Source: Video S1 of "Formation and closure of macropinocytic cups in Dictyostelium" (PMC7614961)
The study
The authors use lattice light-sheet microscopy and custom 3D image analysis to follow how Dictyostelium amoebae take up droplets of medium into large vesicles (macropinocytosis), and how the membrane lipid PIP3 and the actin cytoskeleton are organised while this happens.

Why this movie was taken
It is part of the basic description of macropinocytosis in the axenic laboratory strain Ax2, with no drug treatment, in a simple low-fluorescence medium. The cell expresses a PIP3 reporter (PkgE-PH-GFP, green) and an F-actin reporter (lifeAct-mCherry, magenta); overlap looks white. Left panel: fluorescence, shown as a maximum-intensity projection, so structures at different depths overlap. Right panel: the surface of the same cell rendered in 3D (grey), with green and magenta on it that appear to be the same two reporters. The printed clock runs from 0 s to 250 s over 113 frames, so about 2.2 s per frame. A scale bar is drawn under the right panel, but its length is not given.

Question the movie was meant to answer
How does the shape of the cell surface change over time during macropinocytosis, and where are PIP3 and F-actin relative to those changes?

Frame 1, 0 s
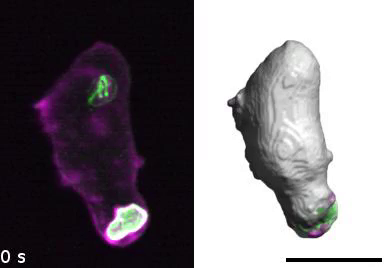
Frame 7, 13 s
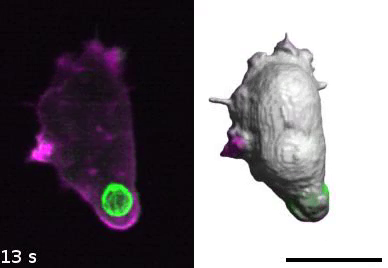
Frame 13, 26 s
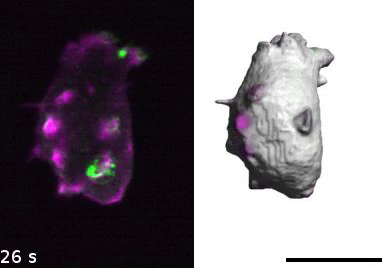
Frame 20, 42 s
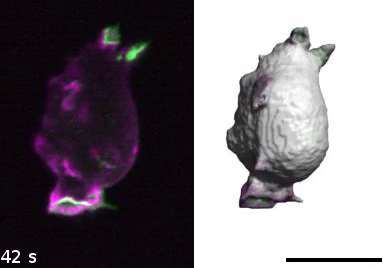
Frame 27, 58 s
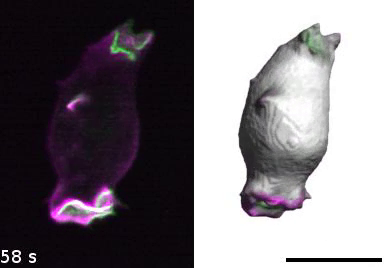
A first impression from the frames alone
The order in which PIP3 and F-actin disappear separates internalised cups from aborted ones. Seen: compartments that become free vesicles lose their actin coat while PIP3 remains (0-13, 127-147, 147-159 and about 199-208 s). Several ruffles that flatten without a vesicle lose PIP3 first (flank crest 62-67 s, dish 82-98 s, knob 203-224 s, end cup 225-244 s). Inference: fate may be read from whether the scaffold detaches from a live PIP3 domain or signalling fails beneath a live scaffold. The background does not state this rule, and it could be tested as a predictor before closure is visible.

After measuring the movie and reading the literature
Vesicles lose actin first; failed cups lose PIP3
In this one cell, 7 of 7 swallowed vesicles shed their first actin coat before the signalling lipid PIP3 and 4 of 4 collapsing surface sites lost PIP3 first, but two stumps left by successful cups also lost PIP3 first, so the order is not shown to predict whether a cup succeeds.

The decisive test, whether the PIP3/actin lag predicts a cup's fate before it closes, was not run: it needs 3D data scored blind to outcome. What follows is description from one cell, with checks in two other movies.

When a Dictyostelium cup swallows fluid, its PIP3-rich membrane ends either inside the cell as a vesicle or on the surface. The first reader saw the reporters vanish in opposite orders. The pixels agree. The first actin coat fell before PIP3 on 7 of 7 vesicles when actin was read on the vesicle rim, 6 of 7 by whole region. PIP3 fell first at 4 of 4 collapsing sites, one of them a doubtful lobe of a surviving domain (images). Clipping and short tracking windows make many lag sizes unreliable; other lags are about 3-9 s. Some traces are not clean: knob actin dips and recovers early, and the tiny vesicle's PIP3 dips and returns.

The authors' failed cup in Video S4 repeats the failed order, 1 of 1, by roughly 10-15 s. The second lip closure in Video S3 repeats the vesicle order; the first supports it only by eye.

The proposed rule does not follow. The second S3 closure, a success, leaves a surface stump whose PIP3 is gone by frame 113 while its actin peaks at frame 114. A prong in the main movie that I read as a remnant behaves alike; a third remnant is a near-tie and two could not be read. One successful cup can thus show both orders. Location, internal or surface, explains the data more simply than fate. Actin also returns on or beside 3 of 7 vesicles as PIP3 collapses, so even the vesicle order is not final. In the main movie coat loss comes at or after sealing, too late to foretell it; in S3 it begins around closure.

The mechanism is untested inference: surface actin depends on nucleators recruited around PIP3 and briefly outlives them, while a sealed vesicle leaves the nucleating rim.

The paper already states that failed cups lose PIP3 'followed by' F-actin (Figure S1C). Figure 1D pictures a vesicle almost without actin but with clear PIP3. It does not set these side by side in what I read; Figures 3-6 were not opened as images. Macrophage work has acutely blocked PI3-kinase and seen ruffles recede and closures fail. In Dictyostelium phagocytosis, signal can fall while actin rises even in completed uptake.

Verdict: a true observation whose halves are stated or pictured in the source. What remains is the measured contrast in one cell and two PIP3-first remnants of successful cups; the predictive reading is untested and unlikely.

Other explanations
1. The sign is a fate signal readable before closure. For: 11/11 signs agree with outcome. Against: 2 successful cups leave PIP3-first remnants; coat loss is at or after sealing; no pre-closure test. About 10%.
2. Display effect (clipping, colour bleed, projection overlap). For: clipped traces, chroma mosaic. Against: flank crest, knob, tiny and top vesicles keep the sign without clipping, as do the separate channels of S4 and the second S3 closure. About 8% for the sign; likely for exact lag sizes.
3. 'Aborted' sites hide small internalised vesicles. For: projection, low resolution. Against: no green ring or dot at frames 29-32, 98-102 or 108-113. Dish uncertain. About 4%.
4. Vesicles merely move away from cortical actin. Against: red on the green rim itself falls. About 3% as the whole cause.

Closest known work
Nearest: PMC7614961 (source, opened): states PIP3-first for failed cups and pictures actin-poor, PIP3-bright vesicles. Left over: measured lags in one cell, the side-by-side contrast, and PIP3-first remnants of successful cups (2 clear). PMC7616836 (passages opened): review; vesicles keep coat and PIP3 for seconds before both disappear, no order. PMC8355319 (passages opened): macrophages; acute LY294002 clears the PI3K reporter, many ruffles recede, closures fail; close to the proposed inhibitor test but no actin lag in passages read. PMC3022777 (passages opened): Dictyostelium phagocytosis; PIP3 or Ras signal can fall while actin rises, including in a completed uptake; particles, not fluid. PMC8590015 (abstract only): Phafin2 and actin on new macropinosomes.

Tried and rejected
- Lag size as a fate score: clipped traces, regions placed knowing the fate.
- Artefact as cause of the sign: unclipped traces and separate channels keep it.
- Hidden vesicles at aborted sites: none seen.
- One order for everything at a successful cup: contradicted by 2 clear remnants.
- Cap above the top vesicle: near-tie, not counted.
- Crescent under the first vesicle: its PIP3 loss preceded the movie, not testable.
- First S3 closure remnant: mask includes vesicle coat, not counted.
- Keyword read of PMC10309190 for early PIP3/actin timing: no match.
- Literature search for a second actin burst: no clear match in abstracts, not pursued.

